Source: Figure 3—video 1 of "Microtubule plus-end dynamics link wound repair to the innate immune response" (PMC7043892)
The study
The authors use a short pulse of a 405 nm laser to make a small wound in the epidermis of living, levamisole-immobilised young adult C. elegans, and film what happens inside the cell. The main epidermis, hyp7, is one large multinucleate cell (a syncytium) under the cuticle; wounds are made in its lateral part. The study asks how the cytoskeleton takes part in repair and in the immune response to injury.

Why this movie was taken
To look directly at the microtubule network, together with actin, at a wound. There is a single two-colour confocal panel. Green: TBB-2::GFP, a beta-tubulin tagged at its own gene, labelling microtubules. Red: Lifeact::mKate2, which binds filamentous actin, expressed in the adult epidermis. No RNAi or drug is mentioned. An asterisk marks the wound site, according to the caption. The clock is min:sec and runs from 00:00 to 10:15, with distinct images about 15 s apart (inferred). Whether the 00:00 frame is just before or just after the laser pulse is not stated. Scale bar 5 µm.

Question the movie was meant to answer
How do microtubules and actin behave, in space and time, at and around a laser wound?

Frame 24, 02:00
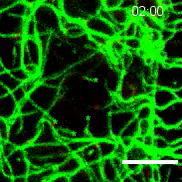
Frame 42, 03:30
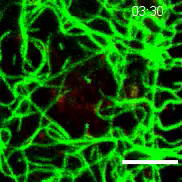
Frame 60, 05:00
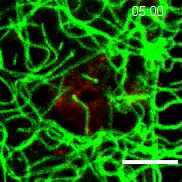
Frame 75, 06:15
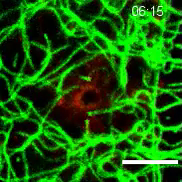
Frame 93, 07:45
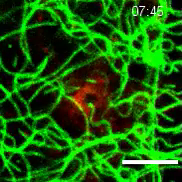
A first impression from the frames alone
The actin haze stops at the surrounding microtubule bundles. Lifeact haze fills an angular area rather than a disc. Along the straight marginal bundle it is present on the wound side and almost absent immediately beyond, from about 03:30 to 07:45. A faint strand on the side nearest the saturated node also borders it around 05:00. The straight bundle is in place by 01:45-02:00, before the haze. Inference: marginal bundles, or membranes and organelles they lie along, may limit where the cortex assembles actin, or the haze may only form where microtubules were cleared. This would be a wound-zone boundary distinct from the later round collar. Both networks could simply follow the laser-damaged zone.

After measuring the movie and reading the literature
Wound actin stops at few microtubule bundles
Around one laser wound in worm skin, the early actin cloud ends at the microtubules on only two of six sides examined, and on only one of them later, so this single wound does not show that microtubules fence the actin in.

The decisive tests could not be run: no supplied movie shows early actin with tubulin removed or with a membrane marker, and none of the five others opened shows microtubules and actin together. This is one wound.

After the laser pulse microtubules are lost over the wound, and from about 03:00 a faint actin haze appears before gathering into a collar. The first reader saw it stop at the surrounding bundles. Line profiles across six hand-drawn margins support that on two at 04:15-05:30, the straight upper-left bundle and the left strand, and only on the upper-left at 06:45-08:00. At the lower-left and right margins actin has mostly faded before the microtubules; the lower drop is small; the upper-right shows none.

The upper-left case is solid as a description. The bundle precedes the haze, and the ground beyond stays at background while actin inside rises about tenfold, in pixels free of the green signal that leaks into red. Yet the fall is graded, half of it before the bundle. As the bundle drifts inward by about 0.3 um the haze limit follows, better than in fixed synthetic hazes; but repair contracts everything, the detrended relation depends on bleed correction, and a second edge measure shows none.

Evidence for the first reader must be stated: in wide boxes actin is higher inside than outside at six of six margins. The outside boxes lie farther from the wound, so decay alone predicts it. Around the full circumference the haze outline shows no relation to the nearest microtubules, while the test recovers a synthetic bounded haze. The pocket behind the right faint strand later fills with actin. Clearance is not enough either: beyond the upper-left bundle microtubules are sparse and actin absent. The left edge adjoins a rounded pocket dark in both colours, perhaps an organelle (inference).

The source paper shows this wound in Figure 3C without discussing the haze edge in the passages read. Tubulin knockdown there gives less and later actin, not wider spread, though later and partial. Irregular actin and membrane patches occur around its other wounds.

I commit to an irregular, contracting recruitment zone whose edge meets microtubules at some sides (about 70%); a local barrier at or under a bundle remains possible (about 15%). The cause is untested. Limited searches found no printed report of such a boundary.

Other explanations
1. The bundle, or a membrane fold/organelle under it, locally limits actin: about 15%. For: lasting upper-left step, bundle earlier than haze, partial co-movement; abrupt left edge. Against: 2 of 6 margins early, 1 of 6 late; the left drop lies slightly inside the strand, beside a rounded dark pocket; the right pocket fills.
2. Haze forms only where microtubules were cleared: about 5%. Against: the area beyond the upper-left bundle is microtubule-poor yet unlabelled; crude cleared area 4,057 px, haze 1,924 px, overlap 1,308 px.
3. Organelle or focal-plane shadow: about 7%. For: the left pocket stays dark in both channels (red 3-7), so it may explain the left edge. Against for the upper-left: diffuse green before the haze is alike on both sides (7.3 and 8.3).
4. Bleed, display or compression artefact: about 3%. Cannot make 46 against 7 in dark-green pixels, but hides the exact edge on bundles; at the saturated lower bundles few pixels are readable.

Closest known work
PMC7043892 (opened), nearest: same wound; microtubule dynamics promote actin recruitment and ring closure. Left as new: only the local coincidence of the early haze edge with microtubules at 2 of 6 margins, which it shows in 3C but does not describe in the passages read. PMC7855202 (opened, passages): C. elegans wound review; actin rings via CDC-42/Arp2/3, microtubule role little understood; no boundary. PMC6636100 (opened, passages): laser-wounded HeLa cells; uniform F-actin over the wound, microtubules growing inward from its edge; no actin edge at a bundle. PMC8410080 (search abstract only): Arp2/3 actin caps meeting actomyosin borders in fly embryos; different boundary.

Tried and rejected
Raw-red edge tracking: inflated by bleed; the corrected steepest edge did not follow the bundle. Enclosure test with rotations: sign changes with threshold. Perimeter correlation: null with a working positive control, but counts some microtubules inside the haze. Wide-box margin comparison: favours the first reader at 6 of 6 but is confounded by distance, so replaced by line profiles across each margin; these margins are hand-drawn and straight, and two are barely readable. My own earlier wording, that only one bundle bordered the haze, was too narrow: the left strand also does early on.

